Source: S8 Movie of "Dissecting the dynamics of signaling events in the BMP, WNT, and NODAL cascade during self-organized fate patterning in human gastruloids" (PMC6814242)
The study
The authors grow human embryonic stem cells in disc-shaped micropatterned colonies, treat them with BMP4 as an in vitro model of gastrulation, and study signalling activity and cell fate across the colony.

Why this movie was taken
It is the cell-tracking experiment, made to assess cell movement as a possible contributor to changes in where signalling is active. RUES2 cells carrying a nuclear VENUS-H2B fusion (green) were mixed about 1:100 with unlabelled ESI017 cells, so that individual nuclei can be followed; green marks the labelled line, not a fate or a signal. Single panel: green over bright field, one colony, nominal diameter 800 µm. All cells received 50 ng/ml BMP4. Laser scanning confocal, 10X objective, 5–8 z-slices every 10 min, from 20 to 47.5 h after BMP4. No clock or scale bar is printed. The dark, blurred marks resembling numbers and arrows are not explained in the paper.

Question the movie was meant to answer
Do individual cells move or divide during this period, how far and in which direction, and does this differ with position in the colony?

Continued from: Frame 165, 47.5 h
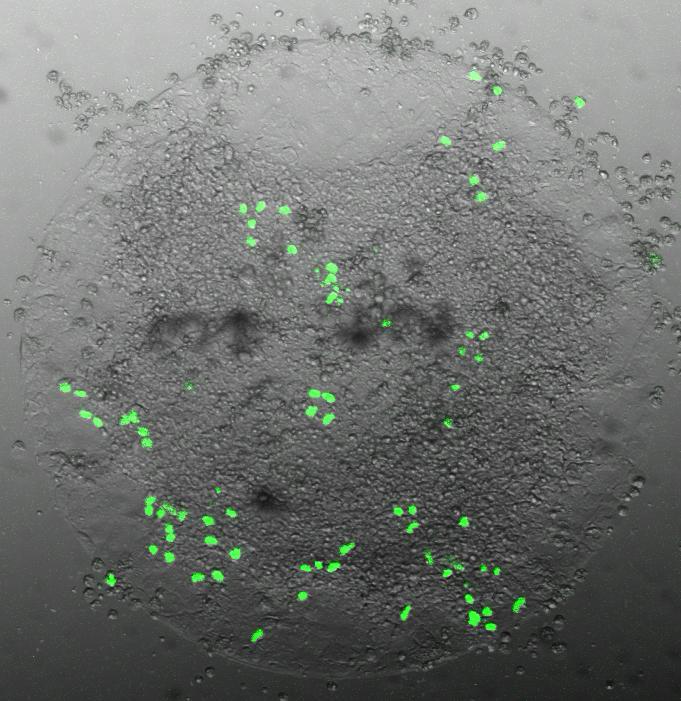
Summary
BMP4 is known to start a WNT and NODAL cascade that patterns such colonies into concentric fates. Here VENUS-H2B shows only where rare nuclei go, when they divide and when they probably die. At 20 h, about thirty labelled nuclei, many in likely sister pairs, sit in a fairly even, cohesive sheet. By 47.5 h there are roughly seventy labelled bodies, so division outpaces loss. Mitoses cluster in bursts (about ten at 27.9-29.7 h and nine or ten at 42.1-44.1 h), often among neighbouring relatives, with a few in between. Chromatin breaks into specks throughout, consistent with apoptosis.

Until about 42 h, cells mostly jostle, typically about 5 µm per hour. Daughters separate 20-40 µm, and relatives loosen and regroup, probably as epithelial neighbours push and pull them. From 42.5 h some marginal cells travel 30-60 µm within hours, outward or along the rim, while the central four stay put. Meanwhile the interior becomes crowded and rough, leaving a flatter margin, visible by 36.3 h and clear at 42.1-47.5 h.

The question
Partly, though clearly for division and local movement. Cells divide at the rim and inside throughout. Most move 5-20 µm between notes in mixed directions, with weak inward bias at 25.9-29.7 and 40.6-42.1 h. Position matters late: after 42 h, more than a fifth of hourly steps beyond 260 µm from the centre exceed 15 µm, against 2% within 180 µm; earlier, at most a tenth did anywhere.

Small steps add up. By 47.5 h, left-border and outer lower-left lineages lie roughly 20-45 µm further in, and one lower-right lineage about 75 µm, while upper-right and lower-centre cells end up to about 105 and 70 µm farther out. There is no colony-wide inward stream. In the companion WNT movie of another colony, the signal is highest near the edge at about 21 h and 110-130 µm inside it by 24-27 h. Here trackable nuclei shift a median of 16 µm from 20 to 27 h, almost none of it inward. Migration is therefore unlikely to carry the signals by itself. One colony, sparse labels and no signalling reporter in these cells leave its contribution unmeasured.

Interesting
First, a crowded interior separates from a flat margin between 27.9 and 42.1 h. The tissue could be thickening, or border cells could be spreading as they become extraembryonic-like; elsewhere outer cells have mixed amnion and trophectoderm features (PMC9106331). The companion WNT movie also shows a low-signal outer margin late on. The texture change is clear; its cause is not. Sections through depth with membrane, E-cadherin and fate markers would test this.

Second, late travellers lie mostly in or beside that flat margin. Weaker contacts or a fate change could release them; I am moderately confident of the association, from few cells. Dense nuclear tracking with a live fate reporter, and perturbing adhesion or ROCK, would test this.

Third, relatives are sometimes lost together: both right-rim partners about 6 h apart (22.0-22.3 and 28.6 h), and an upper-centre pair born at 22.9 h and gone by 26.2 h. Lineages may share a susceptibility, or RUES2 cells may compete poorly with ESI017, as some human pluripotent lines do in mixed culture (PMC8443275). Fragmentation is convincing; either cause is speculative. A caspase reporter, reciprocal labelling of the two lines and a RUES2-only mixture would separate these explanations.

